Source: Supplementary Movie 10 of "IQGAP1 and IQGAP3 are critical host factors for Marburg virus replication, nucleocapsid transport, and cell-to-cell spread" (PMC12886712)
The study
The authors use CRISPR/Cas9 to make human hepatoma (Huh-7) cell clones lacking one, two or all three IQGAP proteins (scaffold proteins that regulate actin), infect them with Marburg virus, and test what these proteins do at different steps of infection.

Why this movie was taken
It is one of five movies (6 to 10) of control and knockout clones, filmed to compare movement of viral nucleocapsids inside cells. The caption does not name the clone; from the order, this is probably the triple knockout (IQGAP1, 2 and 3), but that is not certain. The virus carries VP30-GFP (green), which labels nucleocapsids (small spots, particles about 1 µm long) and accumulates very brightly in viral inclusion bodies, where nucleocapsids are formed. Live widefield-type imaging (Leica DMI6000, 63x oil), 48 h after infection, single panel, one frame every 500 ms for 100 s. No scale bar or clock is printed.

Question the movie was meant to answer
How do the nucleocapsids move in this cell, how far and how fast, and where?

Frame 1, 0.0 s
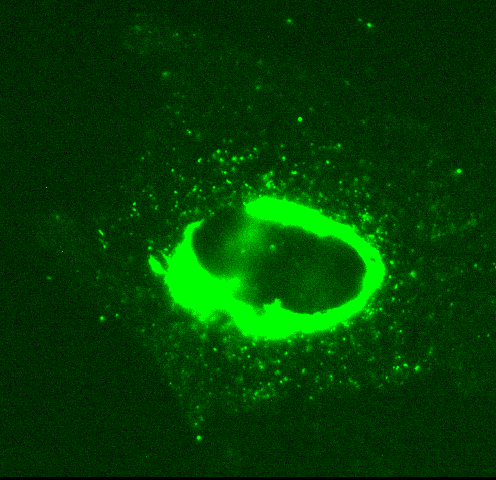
This Huh-7 cell, 48 h into Marburg infection, is a mature virus factory: it has amassed a large VP30-GFP inclusion and has already populated its cytoplasm with nucleocapsids. In filovirus-infected cells, NP and its partner proteins concentrate in inclusion bodies, where viral RNA is made and packaged into helical nucleocapsids about 0.9 µm long. Earlier work shows that released Marburg nucleocapsids travel by actin polymerization [PMC6923871]; the need for Arp2/3 was shown for the related Ebola virus [PMC7407605]. They reach the plasma membrane and bud mostly from filopodia. IQGAP1 has been seen trailing moving nucleocapsids like a contrail [PMC4199773], so this clone, probably the triple knockout, tests whether that transport still works without IQGAPs.

Here the inclusion material wraps almost completely around a dark oval, probably the nucleus, and bulges thickest at one end; its signal is saturated, so assembly inside it cannot be followed. Many small spots, and a few short rods, crowd the cytoplasm just outside this belt, and they thin out toward the periphery, with isolated bright ones far away. Nucleocapsids have therefore evidently been released and some have spread, although distant spots could also be virions or lie on neighbouring cells. A single frame cannot show whether they got there by directed transport or diffusion.

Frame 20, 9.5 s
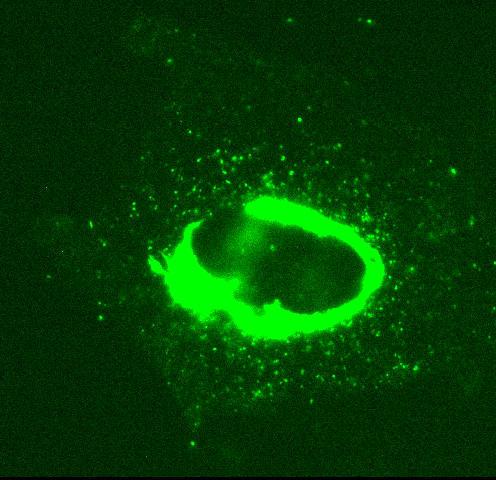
Some nucleocapsids are now clearly being transported. The longest run follows the straight cell margin: one particle passes a nearly stationary neighbour and travels about three rod lengths away from the tapering corner in 9.5 s, roughly 0.3 µm/s taking a rod as 1 µm. A rod beside the thick end of the inclusion belt advances away from it by about two of its own lengths (roughly 0.2 µm/s), first along its own long axis, then turning. A spot in the sparse periphery barely moves for about 3 s, then travels a similar distance outward, and the outermost particle, just beyond the tapering corner, edges outward. Such sustained displacement favours active propulsion over diffusion, probably by actin polymerization, though actin is not labelled.

Transport is selective and not uniformly outward: one bright peripheral spot shifts inward, while most recognizable particles near the inclusion only jitter. These may be trapped in dense cytoplasm or not yet engaged with the actin machinery. The inclusion holds its shape, with no clear release from its rim. If this is the triple knockout, IQGAPs are not strictly required for directed movement, but whether they tune its speed or range needs the control.

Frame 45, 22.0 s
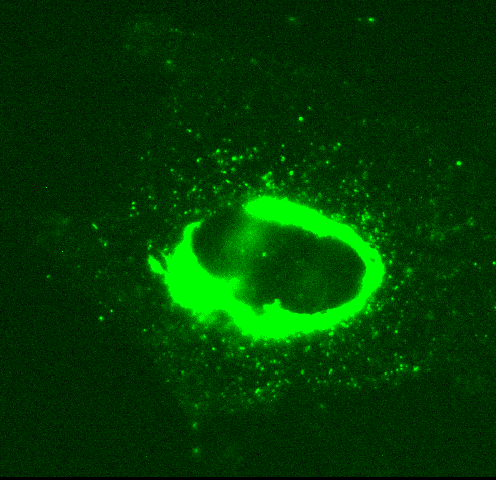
Nucleocapsid transport continues, but in bouts, and one particle reverses. The runner on the straight cell margin goes on for about another rod length, stops near 13 s, then turns back along the same line and covers about three rod lengths by 22 s, reaching roughly 0.6 µm/s between 14 and 18 s. A retraced path suggests a track or edge that confines the particle, perhaps a bundle of actin along the margin, with the push switching ends; neither is visible here.

Others start and stop independently. The rod outside the thick end of the belt slips back about half its length and pivots within about 3 s, then stays put. An isolated bright nucleocapsid in the opposite periphery waits, moves a little over one rod length further out between about 11.5 and 18 s, then stops. The outermost particle stays nearly still until about 18 s, then moves about one rod length further beyond the corner by 22 s, dimming as it probably leaves focus.

A spot over the presumed nucleus, probably in the thin cytoplasm above or below it, and one passing sideways along another stretch of margin each cover roughly 1.5 rod lengths (about 0.1–0.2 µm/s). Such runs and pauses would fit local, intermittent actin propulsion, although changing attachment or obstacles could also explain them. Most nucleocapsids near the inclusion still only jitter.

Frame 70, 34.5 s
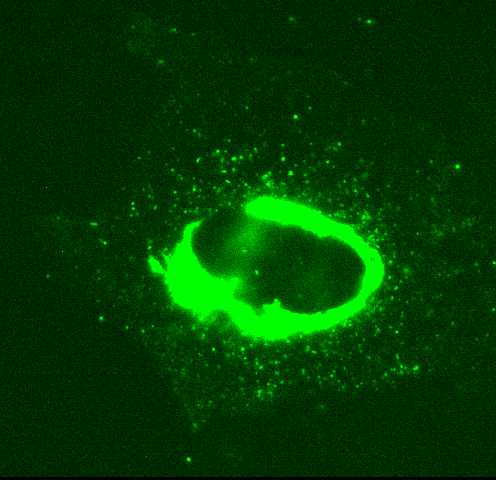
Nucleocapsids keep moving in bursts, and one seems to leave the inclusion itself. A bright spot at the rim of the belt's flank at 22 s separates from it by 23–24 s, dims briefly as if leaving focus, brightens by 29 s among other specks, then runs as a short rod between 32 and 34.5 s, ending about three rod lengths from where it started. This probably shows a nucleocapsid released from its assembly site, though a particle rising into focus beside the rim could look alike.

The margin runner, now heading toward the tapering corner, covers a further three rod lengths or so, with a fast step between 26 and 28 s (about 0.6 µm/s), showing that transport need not be radial. The spot over the presumed nucleus creeps until about 26 s, nearly stops until 31 s, then runs roughly two rod lengths toward the thick end of the inclusion by 34.5 s (about 0.5 µm/s). Its pauses and starts may reflect propulsive actin that is assembled or engaged only briefly.

The outermost particle edges outward until about 30.5 s, then jumps sideways by about one rod length within 1 s and brightens. That is faster than the other runs, so a flexing protrusion or loosely tethered virion is more likely than actin propulsion. The rod pivots again between 26 and 28 s without travelling. Most particles near the inclusion still only jitter.

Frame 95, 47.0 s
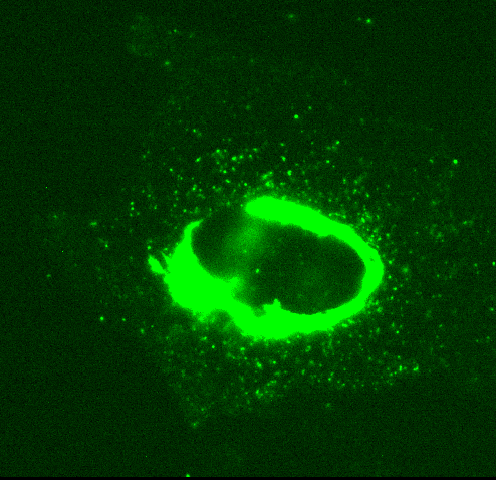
A few nucleocapsids still move persistently, while most are confined. The particle that appeared to leave the inclusion rim now curves around a stationary bright neighbour, following an arc of about two to three rod lengths with a slow stretch from about 39 to 44 s. It stays close to the belt and does not head for the cell edge. Curved paths are common for bodies pushed by actin comet tails, as in Listeria, so this arc would fit actin propulsion, which is not labelled here.

The outermost particle, beyond the tapering corner, advances outward about 2.5 rod lengths by 42.5 s (roughly 0.3 µm/s), with its fastest step between 41 and 42.5 s. It is then cut by the edge of the field, so whether it stops or goes on cannot be judged. It could be a nucleocapsid travelling within a thin filopodium, the kind of site where Marburg virus is known to bud, but no membrane or actin is visible, and an extending protrusion could carry it too.

The spot over the presumed nucleus moves slightly further until about 38 s, shifts back and stops. The margin runner also halts at about 35–40 s and starts back along its line, away from the corner, by about one rod length. Another bright peripheral particle wanders without lasting progress, as if tethered or confined. The inclusion as a whole keeps its form.

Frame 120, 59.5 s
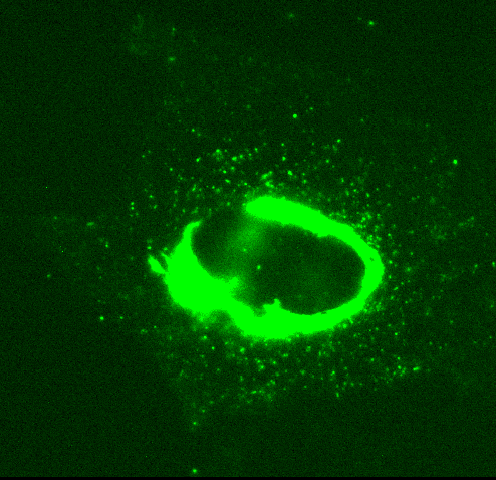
Long outward runs are few in this interval; the clearest travellers curve or follow the margin. The particle near the inclusion rim carries on around its arc by roughly three to four rod lengths, nearly closing a loop about two rod lengths across by 59.5 s, with a slow stretch between about 52 and 56 s. A nearly closed circle is hard to reconcile with a straight filament track and fits a body pushed by an asymmetric local force, probably actin. Dim specks near part of the path leave its identity probable, not certain.

A nucleocapsid at the cell margin brightens as it moves about two rod lengths by 56 s and then stays, so it ran in along the margin and came into sharper focus on the way. The other margin runner is parked.

The outermost particle, cut by the edge of the field until about 49.5 s, has come back toward the cell by a little under one rod length by 51–52 s, waits, then steps sideways by about half a rod length after 56 s. A flexing or retracting filopodium, or a tethered virion, explains this at least as well as actin propulsion of the nucleocapsid itself. The spot over the presumed nucleus remains confined, and most particles near the inclusion still jitter.

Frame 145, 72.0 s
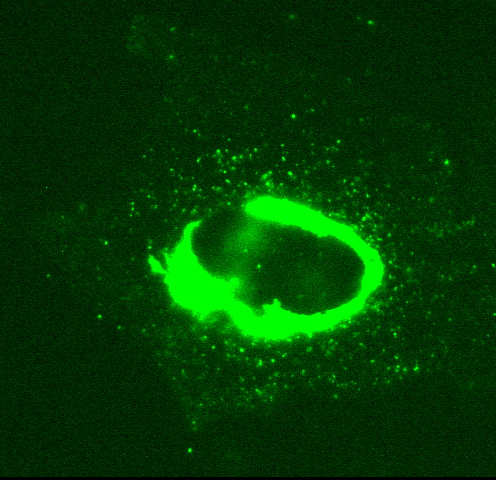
The rod outside the thick end of the inclusion, parked for about 45 s, departs again. From about 58 s it runs outward for nearly two rod lengths, turns sharply near 68 s and continues sideways, in all about 3.5 rod lengths by 72 s (roughly 0.3 µm/s), dimming and blurring as it probably leaves focus. Its long stop was therefore a pause, fitting propulsion that can be switched off and on in one nucleocapsid.

The looping particle returns to its source. It passes the stationary bright neighbour at 62–67 s, then moves straight to the inclusion rim and merges with its signal by about 71–72 s. Release can thus apparently be followed by recapture, although it may only pass above or below the rim.

The outermost particle rests until about 61.5 s, then returns toward the cell by three rod lengths until 70 s (roughly 0.3–0.4 µm/s). A spot in the corner itself hardly moves, so the whole margin is not retracting. A shortening filopodium or a virion drawn inward along one would fit, since filopodial actin flows rearward in other cells, yet inward propulsion remains possible. On the opposite side a bright peripheral particle creeps inward about one rod length, while the margin runner shuttles about one rod length toward the corner and back. Directions are mixed, and most nucleocapsids around the inclusion only jitter.

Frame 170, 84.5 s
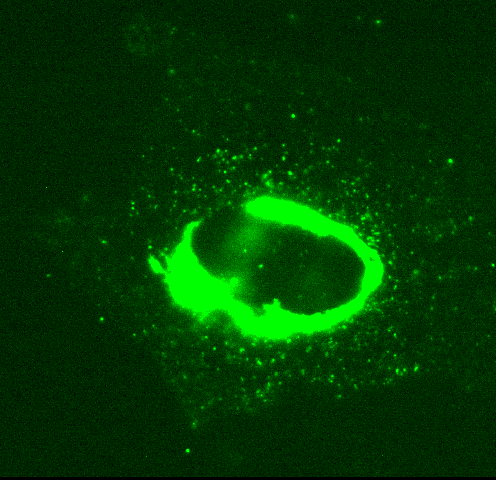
The inclusion rim gives off what looks like another nucleocapsid. On the thin flank of the belt, opposite its thick end, a bulge bright enough to saturate protrudes at 73.5–75 s and separates by about 76 s; by 77–78 s it is a distinct rod. This rod reorients several times next to the belt and ends about two rod lengths from its starting point. Egress of an assembled nucleocapsid is the likely reading, though a rod rising into focus at the rim cannot be excluded.

The earlier rod outside the thick end continues its turned course for about 1.5 rod lengths until 78 s and stops, still out of focus. The margin runner covers about two rod lengths back toward the tapering corner. An isolated spot far beyond the inclusion drifts sideways and slightly inward until 80.5 s, then jumps about one rod length cellward by 82 s (very roughly 0.5 µm/s), and another far-out particle steps sideways by slightly less.

The outermost particle rests until 74 s, moves away from the corner by a little under one rod length by 78 s, then returns, which favours a flexing filopodium or a tethered virion over sustained propulsion. The spot over the presumed nucleus and most nucleocapsids near the inclusion remain confined. Runs go outward, inward and sideways in similar numbers, so the cell shows no clear net outward flow.

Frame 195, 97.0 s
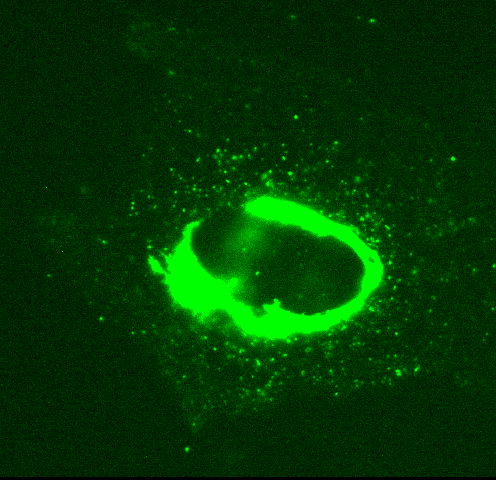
The rod that separated from the inclusion rim now moves off into the cytoplasm. It creeps until about 90 s, then runs along its own long axis away from the belt by about one rod length to reach a stationary spot at 93 s (about 0.4 µm/s). There it swings through nearly a right angle and leaves along its new axis, sliding about one more rod length by 97 s, while the spot stays behind. Movement that follows the rod's long axis fits a push from one end, as actin tails provide for Ebola nucleocapsid-like structures [PMC7407605], and the obstacle probably turned it.

The nucleocapsid over the presumed nucleus also starts again, so its long stop was a pause and not permanent capture. It hardly moves until about 91 s, then glides roughly one rod length by 97 s, partly back toward the inclusion (very roughly 0.15–0.2 µm/s).

A far peripheral particle creeps sideways about one rod length, mostly from 88.5 to 95 s. Two neighbouring nucleocapsids near the cell margin draw together after 88.5 s until they are no longer resolved, and may simply overlap. The outermost particle only jitters, as do most near the inclusion. If this is the triple knockout, short, intermittent runs in varied directions persist without IQGAPs.

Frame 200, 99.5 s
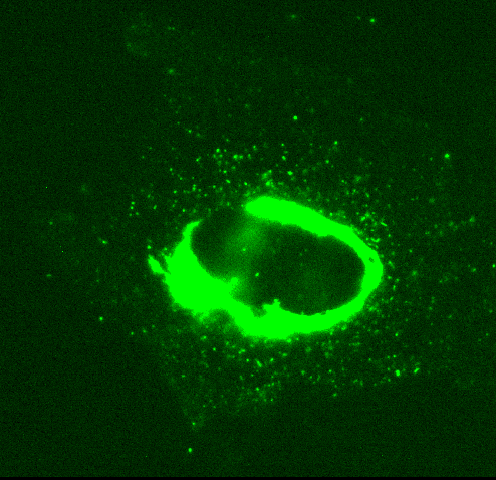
The movie ends with movement still confined to a few particles. The rod released beside the inclusion keeps sliding roughly along its long axis, by only about half its length in 2.5 s (very roughly 0.2 µm/s), and leaves the stationary spot it had swung around. This slower progress on a new heading fits a weak, continuing push.

The isolated bright spot far out beyond the thin side of the inclusion belt hooks sideways until 98.5 s, then inward by nearly one rod length within about 1 s. It has made similar small back-and-forth shifts before, so a tethered particle or a flexing protrusion explains this at least as well as an actin-driven push.

The spot over the presumed nucleus has nearly stopped again after its short glide, which supports intermittent propulsion over sustained cytoplasmic flow. The outermost particle beyond the tapering corner shifts by only about half a rod length, still fitting a flexing filopodium or tether. Most nucleocapsids beside the inclusion still jitter, so movement to the end remains brief, independent and confined to a few particles.

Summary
This Huh-7 cell holds its VP30-GFP in a massive inclusion wrapped around the presumed nucleus, with many nucleocapsids already free in the cytoplasm. Other work shows that filovirus inclusions assemble nucleocapsids, which then travel by actin polymerization to budding sites. Most particles here only jitter for 100 s, while a few run. A margin runner shuttles along the straight cell edge, reversing at about 13, 40 and 58 s. A rod leaves the thick end of the inclusion from 0 to 9.5 s, pauses, then runs again from 58 to 78 s. A spot over the nucleus runs from 31 to 34.5 s, parks, and glides from 91 to 97 s. The inclusion rim is active: one particle seems to leave at 22–24 s, loops and merges back at 70–72 s, and a rod separates at 73.5–76 s and moves off. The outermost particle moves outward until the field edge cuts it at 42.5 s, returns by 70 s, then shifts back and forth. Intermittent actin propulsion probably drives some runs, but actin is unlabelled.

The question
Nucleocapsids move in independent bursts of roughly one to four rod lengths (about 1–4 µm), at very roughly 0.1–0.6 µm/s, with pauses of seconds to about 45 s. The largest spans are about eight rod lengths for the margin runner and six to seven for the rod. They move at the inclusion rim, over the nucleus, along the margins and in the periphery; runs of about one rod or more go outward, inward and sideways in similar numbers, with no clear net outward flow. Speeds match published ones (about 0.1 µm/s at the membrane, 0.4 µm/s in the cytoplasm [PMC6923871]), but range looks short: wild-type tracks averaged 16 µm, in longer recordings [PMC4199773]. In the paper's other four cells (Movies 6 to 9), many particles draw long paths. Directed runs of at least three rod lengths in 10 s make up about 1% of tracks here, against about 1.5–5.5% there, and none here spans 50 pixels (about seven rods) within one automatic track, against 15–48 there. If this is the triple knockout, IQGAPs are not strictly required for propulsion, but their loss may reduce how many nucleocapsids travel and how far. One cell per movie, unnamed clones, crowding and focus keep this tentative. Distances assume a 1 µm rod, and some distant particles may be virions.

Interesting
First, a particle leaves the inclusion rim, makes a nearly closed loop about two rod lengths across and returns, whereas most neighbours stay put. This suggests propulsion without lasting directional guidance; release and recapture could instead be passage above or below the rim, and identity through the dim stretch is only probable. Fast z-stacks with LifeAct, with and without the Arp2/3 inhibitor CK-666, would test it.

Second, the spot over the nucleus ends about four rod lengths from its start, while a neighbouring spot over the same region stays put for the whole movie. This weakens nuclear movement or bulk flow as the cause and favours a switch on individual particles; the contrast is firm, the cause less so. Rescue with tagged IQGAP1, comparing how often and how long particles run, would show whether IQGAPs set this switch.

Third, the outermost particle reverses beyond a nearly still cell corner. It could be a nucleocapsid in a filopodium that extends and shortens, or a tethered virion; confidence is low. A live membrane marker, followed by surface GP staining without permeabilization, could separate these.

